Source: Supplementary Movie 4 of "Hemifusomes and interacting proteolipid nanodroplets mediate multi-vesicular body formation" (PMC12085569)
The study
The authors use cryo-electron tomography of rapidly frozen, unfixed cultured mammalian cells to examine membrane-bound organelles in the thin outer region of the cell (about 150-400 nm of ice thickness), where most organelles are about 100-300 nm across.

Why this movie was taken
Frozen samples give only still views, so the authors also filmed a living cell by light microscopy, to show the kind of region sampled by cryo-electron tomography. It shows the edge of one COS-7 cell (African green monkey kidney line) on fibronectin-coated glass. There is no fluorescent marker and no treatment is stated; contrast is phase contrast with oblique 470 nm illumination, 100x oil objective (N.A. 1.45) with 4x secondary magnification. Single panel, greyscale. Exposures are 30 ms, taken as a time-lapse lasting 6 min in total; with 330 frames this is roughly 1.1 s per frame if evenly spaced (our estimate). No clock or scale bar is visible in the frames supplied. Many vesicles in this region are below the diffraction limit.

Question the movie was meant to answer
How do the edge of a living cell and the organelles within it look and behave over several minutes?

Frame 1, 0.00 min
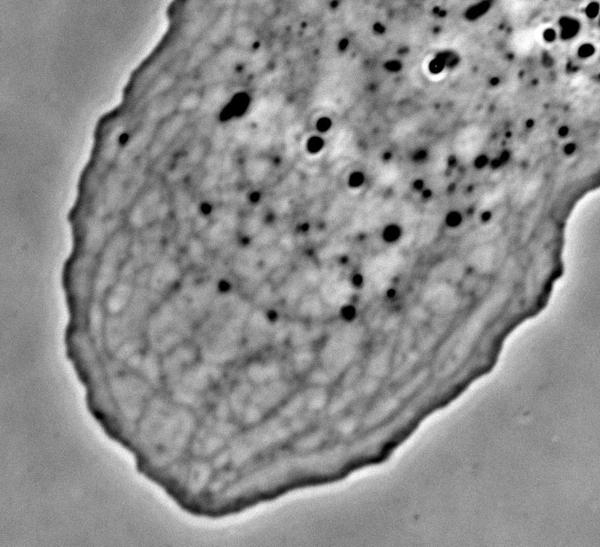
This is the thin, spread margin of a COS-7 cell, where the cytoplasm flattens enough for single organelles to be seen and for cryo-electron tomography to image through it. In such cells, integrins grip fibronectin, actin assembly pushes the edge outward while actomyosin pulls it back, and kinesins and dynein carry endosomes, lysosomes and mitochondria along microtubules, which also help shape the ER. Nothing has been perturbed as far as stated; the movie asks how this region behaves over minutes, which frozen samples cannot show.

At the start the cell is well spread, its edge a dense, gently scalloped rim consistent with an actin-rich cortex or small ruffles; one frame cannot say whether it is advancing. Behind the rim, the cytoplasm holds a mesh of fine strands, polygonal in places and running parallel to the edge in others. The polygons are probably ER tubules, while the parallel strands could also be actin bundles or thin mitochondria. Compact, high-refractive-index bodies crowd toward the cell interior and are nearly absent from the outermost zone. They are probably late endosomes, lysosomes and lipid droplets, which phase contrast alone cannot reliably separate. Fainter specks among them may be small vesicles, whose true size is hidden by diffraction.

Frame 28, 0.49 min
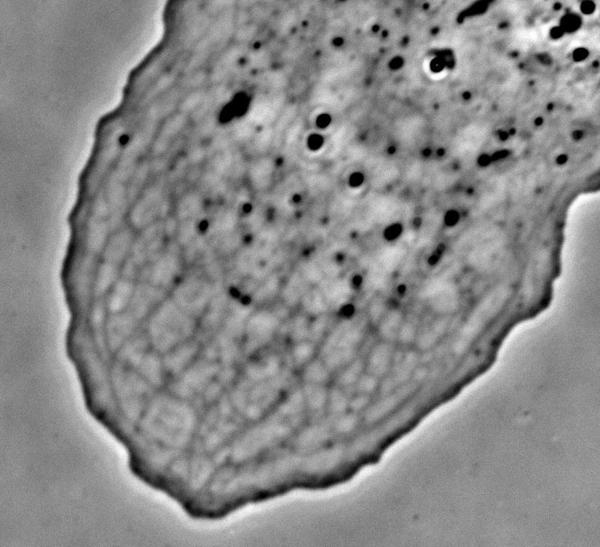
The cell is moving small organelles through its interior while its margin nearly holds position. The rim's scallops shift slightly without net advance, so protrusion and retraction are probably close to balanced.

On the side near the concave edge, one compact body covers several of its own diameters in the first ten seconds, then slows. A second leaves a neighbour, passes beside a large, nearly stationary body and catches up with the first. The two remain distinct lobes, so this is contact, not demonstrated fusion. Two more bodies, at the inner border of the reticulated zone, close in on each other along the line of a fine strand. Fast, directed runs with pauses suggest motors on microtubules, whereas the largest bodies barely move and are probably tethered or hindered by their size.

The outer mesh also rearranges: some polygons persist while others redraw, which favours ER over fixed actin bundles there, though slight refocusing may add to the change.

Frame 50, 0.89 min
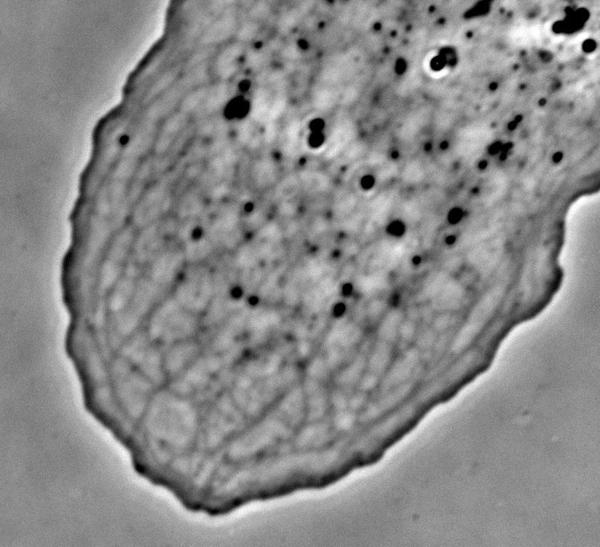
The cell is carrying small organelles inward along what is probably a shared microtubule path beside the concave edge. One compact body stays almost still until about 0.7 min, runs inward within several seconds, then stalls; farther in, another small body moves stepwise toward a cluster that keeps rearranging. By 0.8 min, several bodies lie in a line between them. The inward bias suggests dynein, although motor identity and microtubule polarity are not visible.

Contacts between organelles are proving reversible. The pair at the inner border of the mesh has separated, and its gap widens and narrows repeatedly, as expected if opposing motors or a tether act on it. A small lobe parts from one large elongated body, by undocking or fission, while two other large bodies slowly come into contact.

The mesh keeps remodelling around persistent polygons. The rim shows only local give and take, with a small bulge shifting along the shoulder beside the concave edge.

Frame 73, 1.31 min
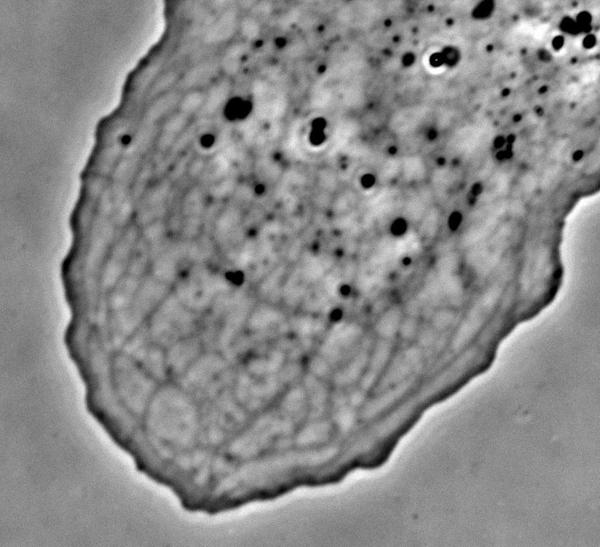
The cell is moving organelles both inward and outward, and their encounters range from brief passing to lasting contact. A small body meets a large, almost stationary organelle at about 0.97 min and is lost against it by 1.04. A lobe then appears on the outward side by 1.09, separates by 1.17 and moves off toward the margin. Sliding over or under the large organelle is probably the simplest explanation, but docking followed by release of a different body is also possible.

Nearer the mesh, one body travels outward and pauses by 1.09 min. Two others close together, then join it in a compact trio by 1.31, though fusion cannot be judged. Crossing microtubules or tethering could gather them.

Beside the concave edge, another body lingers against a large one, passes it between 1.17 and 1.24 min, and joins a smaller body farther in, supporting the shared-track idea. The outward runs show that the earlier inward bias was local, probably reflecting both kinesin and dynein activity. The margin makes no clear net advance.

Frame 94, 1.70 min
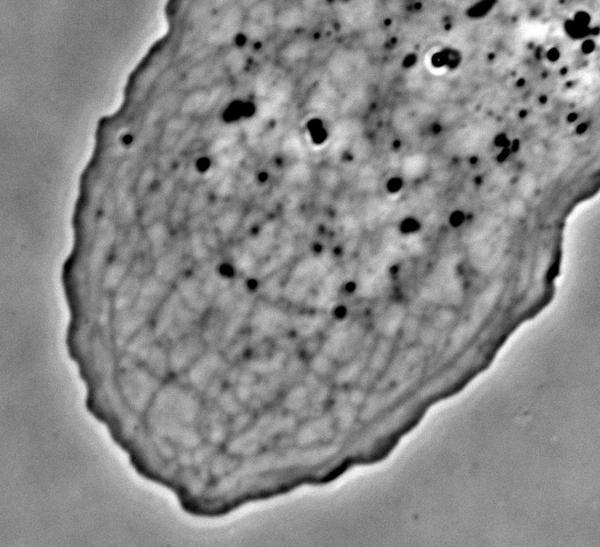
The cell keeps loosening and re-forming contacts between organelles, and no group here shows evidence of having fused. The compact trio at the inner border of the mesh stretches by 1.44 min, and by 1.50 one body has parted from it. That body then holds its distance on a fine strand leading toward the neighbouring pair, possibly an ER tubule.

Beside the concave edge, the body that passed the large organelle overtakes the small resident body farther in and runs on inward by 1.37 min. A second small body, usually found at the inner side of the large organelle, is left a little way out as the runner leaves, then drifts back and settles against it by 1.64. A flexible tether would explain this short excursion and return, though a brief motor reversal is possible. Nearby, a denser body appears to merge with a fainter one at 1.50 min, then emerges beyond it, so it probably slid past.

Toward the opposite margin, a mid-sized body hardly moves until 1.44 min, then runs quickly toward the cell's tip and slows. Another drifts steadily inward, so size alone does not prevent transport. The margin remains balanced overall.

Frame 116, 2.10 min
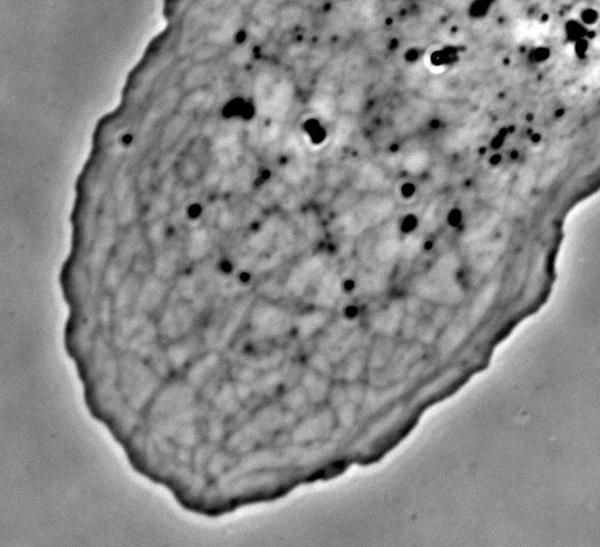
The cell is dispersing organelles that had gathered beside the concave edge. A tight cluster of about four bodies stretches after 1.77 min, then opens into a loose group of smaller bodies by 2.10. Separating neighbours explain this more simply than fission, especially as other bodies join from farther in. One newcomer was half of a pair that splits between 1.77 and 1.82 min: it runs outward and halts just short of the cluster, while its partner retreats inward. Opposite runs from one site suggest each organelle's motors are regulated individually.

At the inner border of the mesh, two members of the former trio overlap as one rounded profile by 1.71 min. At 1.75-1.77 a body emerges from it on the inward side, pauses, then leaves inward after 1.90. Overlap or docking followed by release fits this better than stable fusion. The remaining pair closes part of its gap without merging.

Runs elsewhere are equally abrupt. Between 1.82 and 1.90 min, a small body jumps inward toward the large bodies, while a mid-sized one toward the opposite margin jumps tipward; both then stall. One large body creeps closer to its large neighbour. An organelle beside the opposite margin stays put, so probably tethered or not engaged by motors. The margin still shows no clear net advance.

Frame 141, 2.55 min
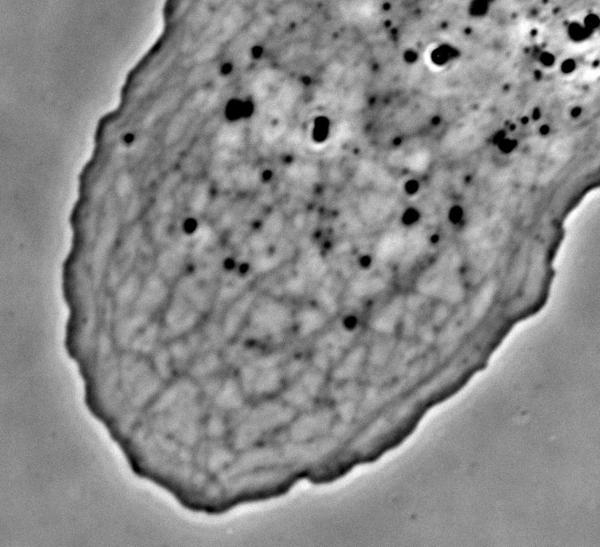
The cell is regathering the group beside the concave edge, so its earlier dispersal was reversible. Several bodies line up along the cell's long axis by 2.17 min, consistent with a shared microtubule path. One drifts tipward, then reverses and joins a compact cluster by 2.41; this persists to 2.55 with lobes still distinct, so it is probably docking rather than fusion.

Elsewhere neighbours part. Of two bodies near the inner border of the mesh, one runs inward between 2.41 and 2.48 min while the other creeps tipward, again suggesting independent motor control. Toward the opposite margin, one small body travels tipward in steps, and a larger one creeps the same way. A large two-lobed organelle pivots but stays joined, as if held together by a tether or shared membrane.

At the rim, a notch shifts along the edge toward the tip as the neighbouring edge bulges slightly, probably local actin-driven protrusion without overall advance.

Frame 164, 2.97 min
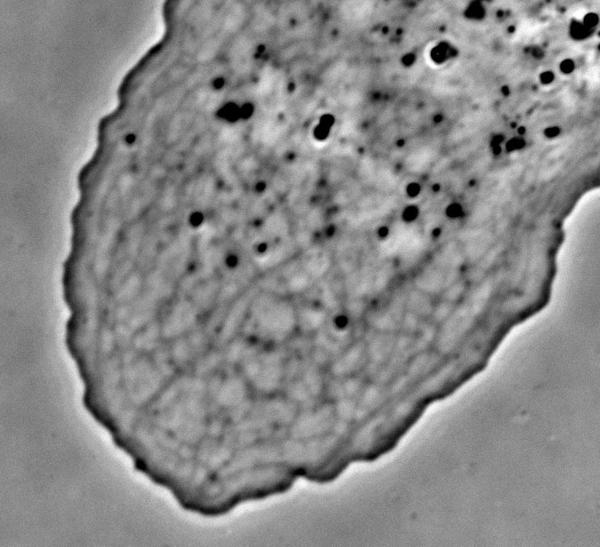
The cell is passing organelles between the cluster beside the concave edge and the large bodies nearer the mesh, suggesting the two sites share a microtubule route. The regathered cluster loosens at about 2.70 min but mostly stays together. A faint small body, first distinct between the two sites at 2.77 min, runs tipward and by 2.90 halts against a large body. A mid-sized organelle from the inner border of the mesh moves inward, reaches the same group by 2.83 min, then stalls. Arrivals from opposite sides suggest that organelles are captured there, perhaps by ER contacts or crossing microtubules.

Farther in, three small bodies converge from 2.70 min, and by 2.97 one elongated body lies there. This could be fusion, but overlap below the resolution limit, or one member leaving, fits equally well. The inner-mesh pair separates in steps: one partner moves inward while the other hardly moves. The margin still shows no clear net advance.

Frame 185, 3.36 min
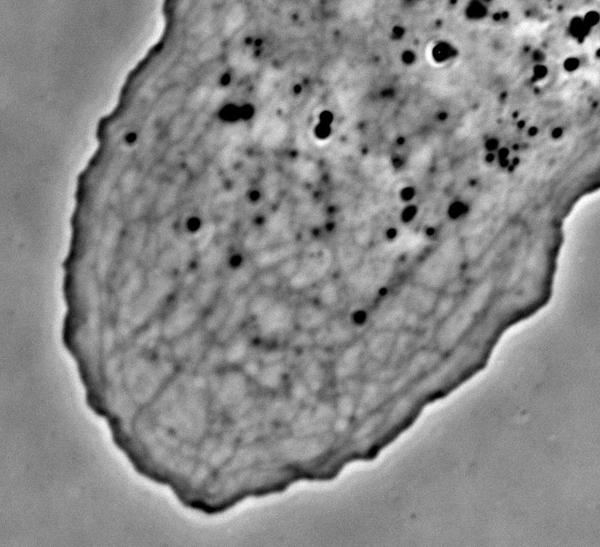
The cell is sending organelles both ways past the large bodies near the mesh, so capture there is selective. One small body is probably seen beside them at 3.10 min, then running tipward to a fine strand by 3.28 and halting near a mid-sized organelle that is creeping inward. Another appears on their tipward side at 3.17, reaches them by 3.23 and probably emerges beyond them by 3.36, though links between these sightings are inferred. The large organelles hardly move, consistent with tethering while smaller cargo passes on nearby microtubules.

The cluster beside the concave edge tightens by 3.10 min, then opens into at least six distinct bodies by 3.36, again favouring reversible docking. The elongated body farther in resolves into two lobes at 3.10, closes up, then separates by 3.36. This weakens the earlier suggestion of fusion in favour of overlap. The rim notch near the tip shallows without clear net advance.

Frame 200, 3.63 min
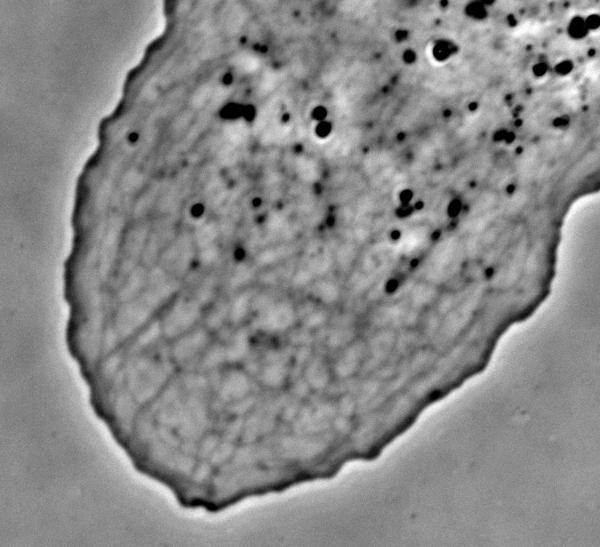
The cell is clearing small organelles from the cluster beside the concave edge while hauling others inward. Between 3.36 and 3.45 min, a streaked body leaves the cluster tipward. One body then sits just outside it and stays put, while another is in the normally sparse peripheral mesh by 3.50, then drifts tipward slowly. The remaining cluster compacts, probably depleted by kinesin-driven exits, though I infer the second body's origin.

Nearer the mesh, the mid-sized organelle and its small neighbour travel inward together along one strand, keeping nearly constant spacing. A tether or movement of the strand itself would explain this better than two independent motor runs. A small body ahead of them reaches the large organelle by 3.39, then drifts back. Farther in, another races past two near-stationary bodies and stalls by 3.50, showing how brief directed runs are. The two large rounded bodies, in contact since the first minute, loosen at 3.45 and show a narrow gap by 3.50, so their long contact had not joined them for good.

The rim smooths slightly near the tip without clear net advance.

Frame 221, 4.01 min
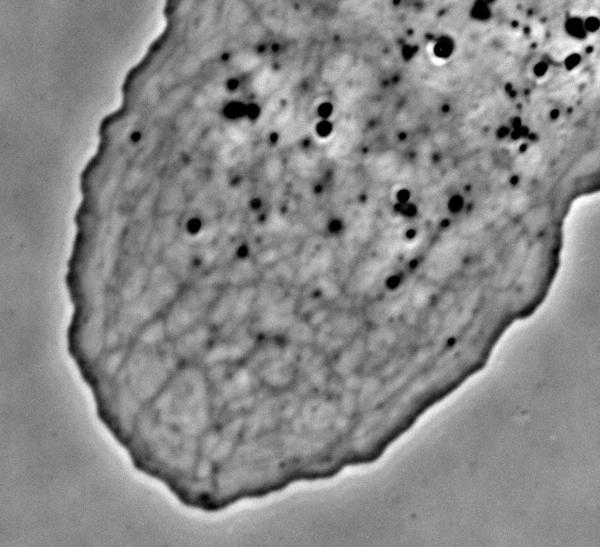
The cell is probably relaying a small organelle inward, which supports a shared microtubule route between the large bodies near the mesh and the cluster beside the concave edge. A small body reaches a large organelle by 3.68 min, appears beyond it at 3.76, elongates the next body's outline at 3.88 and sits farther in by 3.94. By 4.01 the cluster has regathered into about five lobes; linking these sightings to one organelle is my inference. Another body reappears on the tipward side of the large organelle from 3.88, so these contacts are probably brief passing or docking.

The stray organelle in the peripheral mesh hardly moves until 3.76 min, runs tipward parallel to the margin, then stalls by 3.94, as expected if a motor, probably kinesin, engages only intermittently.

Farther from that edge, a loose group of small bodies condenses into one rounded profile by 4.01, by overlap or fusion. The opposite margin starts to draw inward, by a few tenths of a large organelle's width, while the other edges hold. Retraction is probably beginning to outpace protrusion there.

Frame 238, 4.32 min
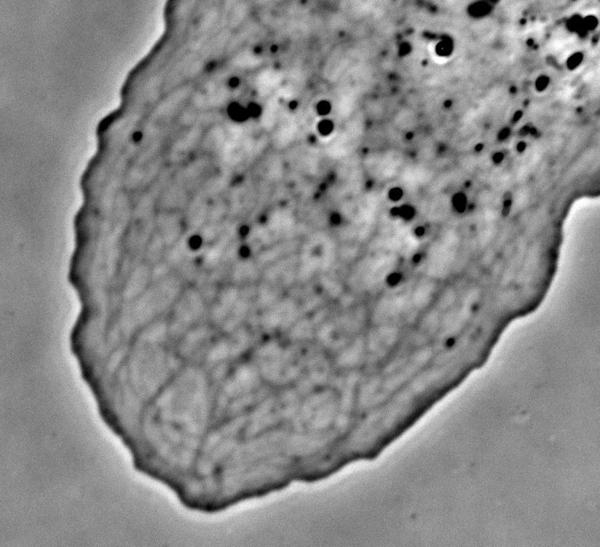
The cell is again scattering the cluster beside the concave edge, and one organelle is passed from it toward the tip. The cluster spreads into a row by 4.16 min, then separates into several distinct bodies by 4.32, another sign that its contacts are reversible. A small body leaves its tipward side after 4.07 and reaches a nearly stationary neighbour by 4.16. Together they form one elongated profile that shows two faint lobes by 4.32, so docking or overlap is likelier than fusion. The fading probably reflects a change in height.

Nearer the mesh, a small organelle creeps along a strand to a large one and joins its outline by 4.21.

Toward the opposite margin, a mid-sized organelle and a small one run tipward, both stalling by about 4.12, while a nearby small body drifts inward. The shared timing could be coincidence or local cytoskeletal movement, whereas the opposite drift fits individually controlled motors. The stray peripheral organelle stays put. The opposite margin keeps retracting and folds into a shallow notch by 4.21, while the rim nearer the concave edge holds, so the imbalance is local.

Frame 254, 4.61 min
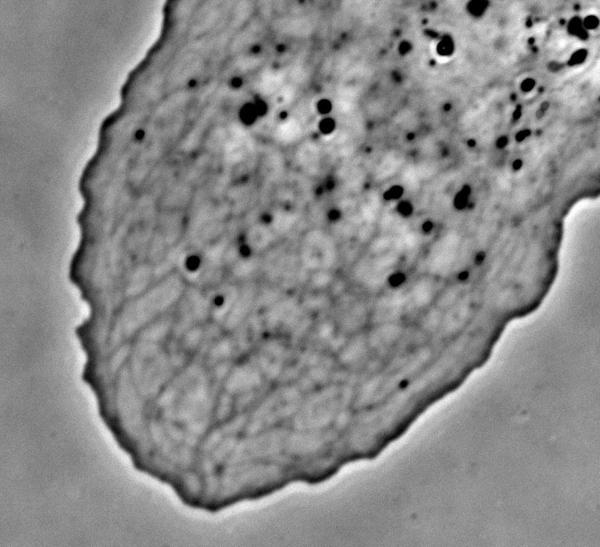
The cell is now sending several small organelles tipward, probably with kinesin carrying them along separate microtubules. The stray peripheral organelle resumes its run parallel to the margin between 4.38 and 4.47 min, then slows, which repeats its earlier intermittent motor engagement. At the inner border of the mesh, one member of a pair passes its nearly stationary partner by about 4.41, runs out into the mesh and stalls by 4.52. The mid-sized organelle nearby starts creeping tipward only after about 4.41.

Beside the concave edge, the two-lobed profile travels tipward and separates into two bodies at 4.41; these close up by 4.47 and part again by 4.61. This supports docking over fusion, and a flexible tether or shared track would keep them together. Another small body joins a large organelle's outline by 4.47, with fusion unresolved. The inner cluster tightens and loosens again.

The opposite margin goes on retracting: its notch sharpens by 4.61 into a deep cleft, where the edge has withdrawn by about one large organelle's width. Such a sharp cleft suggests that adhesion, or protrusion on either side, resists the pull unevenly. The large two-lobed organelle nearby also shifts inward, perhaps drawn by the same contraction.

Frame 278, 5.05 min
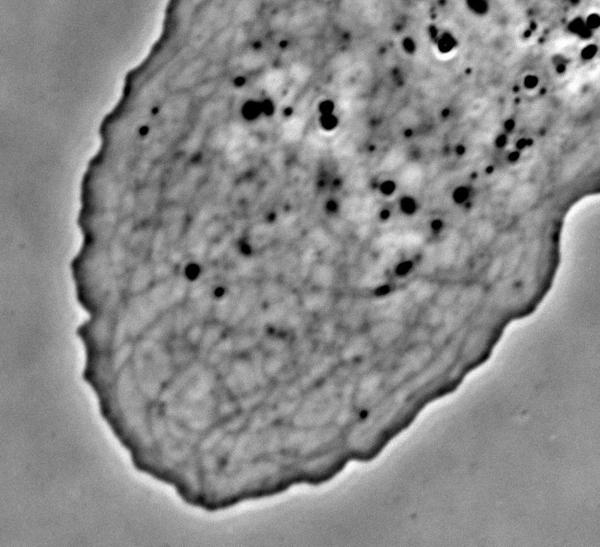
The cell is moving small organelles past larger, slower ones, and the reversible contacts extend to bodies that had seemed joined. Beside the concave edge, the pair closes into one elongated profile by 4.83 min, slides past the mid-sized organelle along a visible strand, and lies on its far side by 5.05. Nearby overlapping tracks would explain this, but whether the pair has fused is unresolved.

Nearer the cluster, a lobe parts inward from a large organelle by 4.91 min, and two small bodies line up there by 4.98. Undocking fits the earlier arrival at this site, though fission is possible. The neighbouring large organelle also releases a small lobe, which stays close by. Farther off, the two large rounded bodies come back into contact by 4.76. A small body beside one of them joins its outline at about 4.67 and can no longer be told apart by 4.91, by docking, fusion or sliding over it.

The stray peripheral organelle runs tipward mainly between 4.69 and 4.83 min, then nearly stalls. Toward the opposite margin, a small body jumps tipward between 4.83 and 4.98 and halts beside another, again suggesting intermittent motor engagement. The retraction of the opposite margin slows, and the cleft starts to fill, while the edge stays well inside its earlier line.

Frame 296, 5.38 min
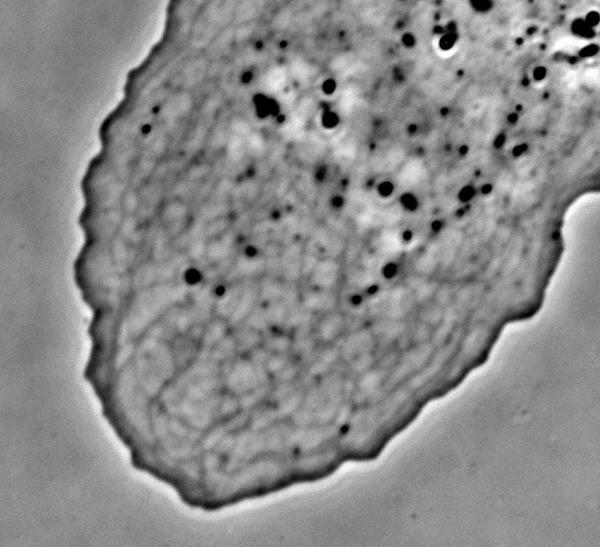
The cell is moving a train of organelles tipward beside the concave edge, and their staggered runs suggest a shared microtubule with separately engaged motors. The elongated profile leads, and the mid-sized organelle follows after a quick step around 5.22 min. By 5.33 the leader stretches, and by 5.38 it parts into two small bodies on one line. This favours prolonged docking over the possible fusion noted earlier, though fission cannot be excluded.

Another small body leaves the large organelles after 5.22 and jumps toward this track. From the loosening cluster, small bodies reach the other large organelle; one probably passes it by 5.33, supporting the relay route.

The two large rounded bodies draw apart again from 5.22 onward, with a small profile emerging from one of them into the gap. It may be the small body that docked there earlier, or a membrane link drawn out between them. Their large two-lobed neighbour compacts by 5.16, meets a small body by 5.33 and keeps shifting inward.

The stray peripheral organelle creeps until about 5.22, then runs tipward again. The opposite margin enters a second phase of retraction: the edge beside the cleft withdraws too, so the cleft opens into a broad, indented front. Contraction or loss of adhesion could drive this.

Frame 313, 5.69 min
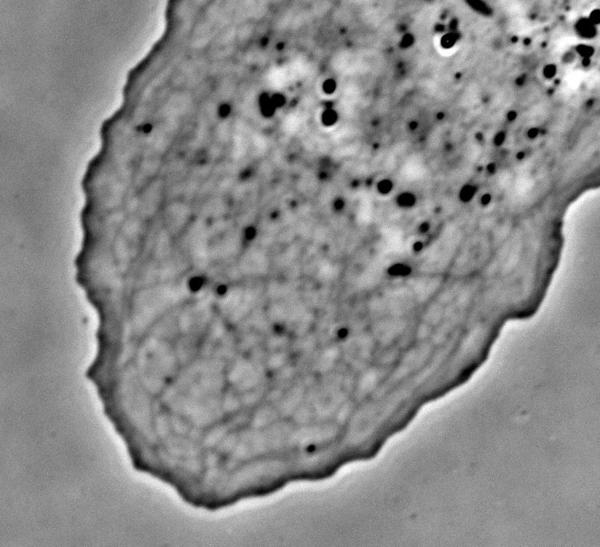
The cell is splitting up its organelle train as motors act separately on each member. The leader beside the concave edge moves tipward, streaks forward between 5.54 and 5.64 min, then stalls. The small body behind it drops back instead and joins the mid-sized organelle's outline by 5.64. That elongated profile then turns onto a crosswise strand, as if docked organelles were switching tracks; fusion is unresolved.

Farther in, another body darts to a nearly stationary neighbour around 5.58 min and ends just tipward of it, with the two still distinct. Near the opposite margin, a small body disappears against the large organelle by 5.49 and a similar one appears on its inward side by 5.54, probably having slid past, though exchange is possible.

The stray peripheral organelle runs until about 5.54, then nearly stalls. A mid-sized organelle near the opposite margin steps outward between 5.43 and 5.54, again favouring intermittent motor engagement. Outward transport therefore continues while the opposite margin itself keeps pulling in. A small speck now lies outside that edge and stays fixed as the cell withdraws from it, possibly membrane or adhesion material left on the fibronectin.

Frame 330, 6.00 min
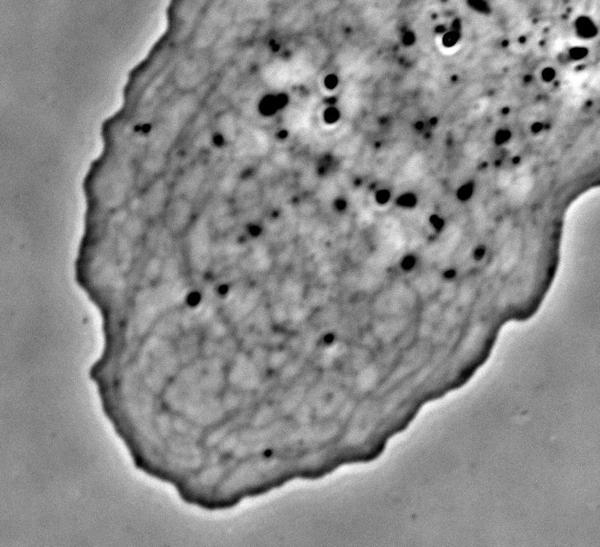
The cell breaks up another docked pair, and one member leaves by a different route. The elongated profile beside the concave edge pivots by about 5.84 min. A small body then streaks along the crosswise strand toward that edge at 5.89 and stands alone by 5.95, while its mid-sized partner stays behind. This argues against lasting fusion and supports track switching, though fission is possible.

Nearby, one small body runs inward to its neighbour and forms a two-lobed profile by 5.95, while another leaves a large organelle after 5.74 and travels tipward in steps. Near the opposite margin, a mid-sized organelle drifts inward, then reverses and steps tipward from about 5.84, as if dynein and kinesin alternate on it. The stray peripheral organelle runs along the margin until about 5.80, then stalls.

The margin does not end where it began. The opposite margin has withdrawn by up to about two large-organelle widths, the tip and lower flank by less than half of one, and the rim at the concave edge hardly at all. Over six minutes the visible part of the cell loses about 4% of its area, so retraction has outpaced protrusion, mostly on one side, while organelle traffic goes on.

